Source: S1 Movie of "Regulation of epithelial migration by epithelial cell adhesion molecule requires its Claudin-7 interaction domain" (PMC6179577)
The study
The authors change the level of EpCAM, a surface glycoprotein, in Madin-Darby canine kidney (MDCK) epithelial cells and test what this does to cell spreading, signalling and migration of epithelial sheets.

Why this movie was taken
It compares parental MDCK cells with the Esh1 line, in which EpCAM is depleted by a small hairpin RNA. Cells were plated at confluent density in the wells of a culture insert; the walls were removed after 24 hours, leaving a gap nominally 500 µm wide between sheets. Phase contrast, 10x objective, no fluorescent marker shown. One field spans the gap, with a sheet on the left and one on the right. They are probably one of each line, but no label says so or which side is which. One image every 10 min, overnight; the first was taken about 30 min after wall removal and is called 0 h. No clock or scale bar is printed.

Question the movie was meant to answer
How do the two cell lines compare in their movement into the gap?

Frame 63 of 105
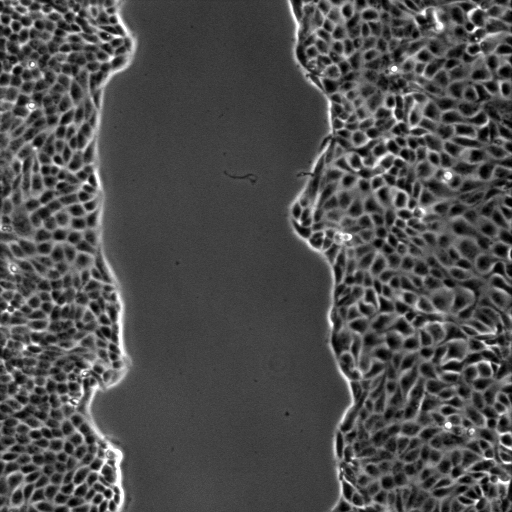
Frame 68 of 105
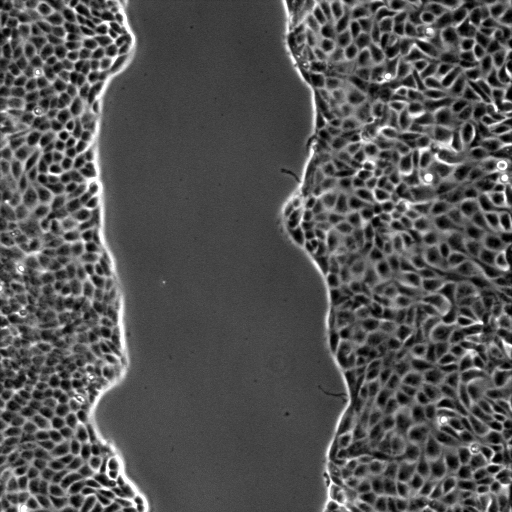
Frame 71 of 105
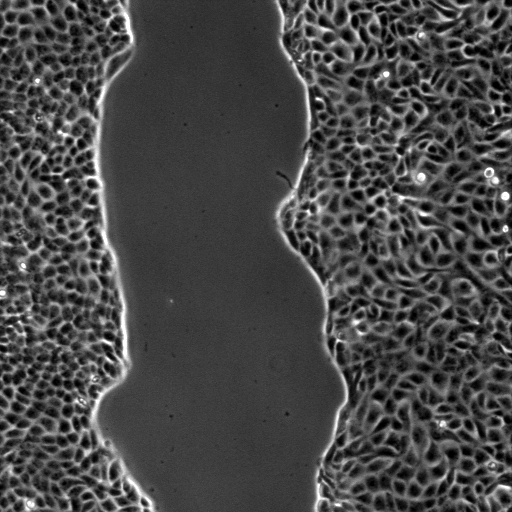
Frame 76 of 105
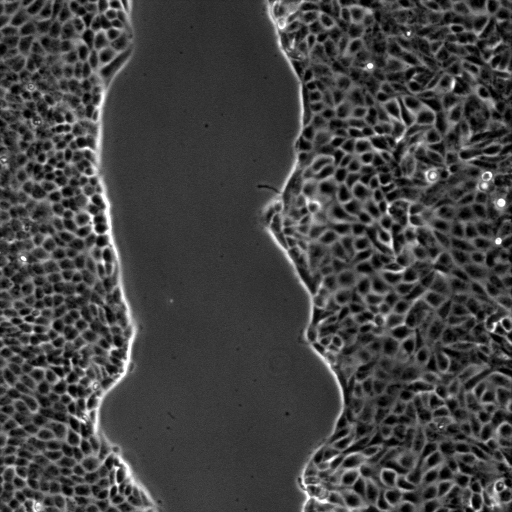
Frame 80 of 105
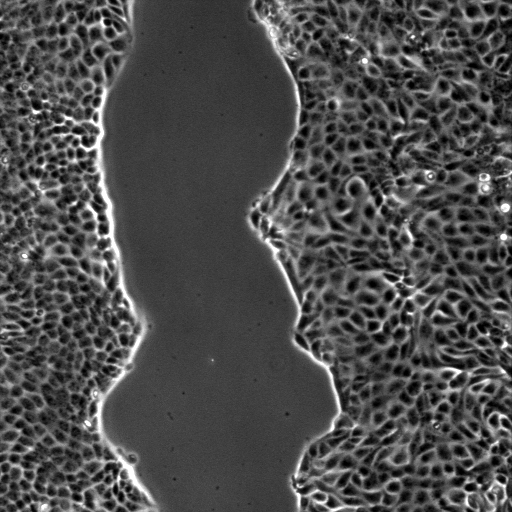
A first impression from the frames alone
The slow sheet's best sites move as fast as the fast sheet's leading tip; it has fewer of them. Seen: from about frame 93 to the end the left main projection advances about as fast as the right shoulder tip or slightly faster, roughly 20-25 µm/h if the gap was 500 µm. The left sheet's lowest margin also ran fast around frames 63-68, while its upper margin gained only about 30 µm in the whole movie. Inference: the roughly threefold difference in mean advance may lie in how many marginal sites become and stay active, and how far they recruit neighbours, more than in the top speed of the crawling machinery. If one sheet is Esh1, EpCAM loss would then lower the threshold for starting or spreading outgrowth. The background and mean-speed comparison do not address this.

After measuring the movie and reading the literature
Slow cell sheet has few fast spots
In one field, the best outgrowth of the slow kidney-cell sheet advances, for the last two hours, as fast as the fast sheet's leading tip, but the fast sheet still has higher peaks, and equal top speed is not found across the paper's other movies.

The tests that would settle this, labelled density-matched replicate fields and a perturbation of leader formation, cannot be run here, and equal top speed, the boldest part of the claim, failed.

Two sheets face a gap and the left is three times slower. The first reader saw that the left sheet's best outgrowth still keeps pace with the right sheet's leading shoulder. This is true: from frame 93 to the end they move 24.5 and 22.5 µm/h, and reading the bright edge directly agrees. The left lower margin made a burst of about 42 µm/h while the upper margin gained about 40 µm overnight.

But this is one projection in its last two hours, compared with an ordinary stretch of the other side: the right shoulder itself reaches 31 µm/h. Over the whole edge the sheets differ 4.1-fold at the median and 1.5-fold at the 99th percentile, which excludes equality. The top-speed gap was wider early (2.1) than late (1.4).

What differs most in this field is rest. The left edge is nearly still for 47% of edge-time, the right for 4%, and active stretches on the right merge and last. Scaling the left's speeds does not reproduce the right; having more active edge or adding a constant speed both do, and which is better depends on the time window.

In the other four usable pairs the slow side has less active edge and lower local peaks in 4 of 4, and equal active speed is rejected in 2 of 4. The larger gap at the median recurs in S2 (weakly) and S5, but not in the two overexpression movies. Each pair is one field.

This left edge is also atypical. Its gain at 6 h is well under half the paper's MDCK mean, and it rests more than control edges in S2-S4. It is about 20% denser than the right, and moves slightly faster where the gap is narrow.

The paper plots no local speeds, but Fig 4E-F reports more leader cells and lamellipodial edge in Esh2, and its model has protrusion made easier. The nearest earlier work explains mean MDCK border speed by the number of leaders, each moving at nearly constant speed.

Verdict: seen, a correctly measured parity of two tips and a large difference in resting edge, in one field. Untested, that EpCAM loss causes it; even sheet identity is inferred from figure order. The idea is largely the authors' and earlier work's; only the local speed distributions are new.

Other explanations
1. Atypical field (about 60% that it sets the size of the contrast). Left area gain at 6 h is about 17x10^3 µm² against a paper mean for MDCK of about 46x10^3; right about 69x10^3 against about 65x10^3 for Esh1. The paper's mean ratio is about 1.4, not 3. Control edges elsewhere rest less than this one: 0.10 (ctrl, S2), 0.11 and 0.20 (MDCK, S3, S4) vs 0.47 here.

2. Additive drive on the whole fast edge (spreading, density, pressure; about 40%). Left/right cell density by dark-blob count 1.22 in S1 and 1.25 in S2 at frame 1 (a rough count, one field each). For: the shift model fits S1 at 4 h and is preferred in S2 (42-48 of 60). Against: active fraction preferred in S1 at 1-2 h (60/60, 40/60).

3. Nearness of the other sheet (about 20%): left speed vs local gap rho -0.23 (S1), -0.27 (S2); confounded with time.

4. Pure scaling of speed: clearly poor only in S1. In S2 it is at the noise floor (2.98 vs 2.90). In S3 it fits best (60/60). In S4 scaling is favoured but all three models lie below the floor at 1 h, so none is excluded. In S5 no model is favoured consistently, and scaling wins 44/60 at 4 h.

5. Artefact (drift, tracking): under 5%.

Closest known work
Nearest: PMC3591275 (Sepúlveda 2013, opened). Wild-type MDCK border: slow without leaders; each leader moves at nearly constant speed and entrains about one correlation length; mean border speed rises with leader number. Same decomposition of mean speed; no EpCAM, no paired lines.
PMC6179577 (source, opened): same cells; more leaders and lamellipodia with less EpCAM; no local speeds.
PMC6110746 (Vishwakarma 2018, passages): leader spacing and territory follow force correlation length and shift with contractility drugs; no EpCAM.
PMC11023636 (Chen 2024, passages): PIEZO1 suppresses leader formation and coordinated direction in keratinocytes; same kind of claim, other protein.
PMC4831833: abstract only.
Left as new: only the local speed distributions of these EpCAM pairs.

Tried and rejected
Stage drift. Pure speed scaling for S1. Strictly equal top speed for S1. Choosing between larger active fraction and added constant: tried, undecided. Early S4 and S5 maxima of 80-136 µm/h came from overhanging or irregular outlines and were masked later.
Split by time: the S1 q99 ratio is 2.13 (1.44-3.40) in the first 6 h and 1.37 (1.24-2.08) in the last 6 h, so near-parity is mainly late. S2's last 6 h before contact is the one window compatible with equal top speed: 1.21 (0.86-1.79).

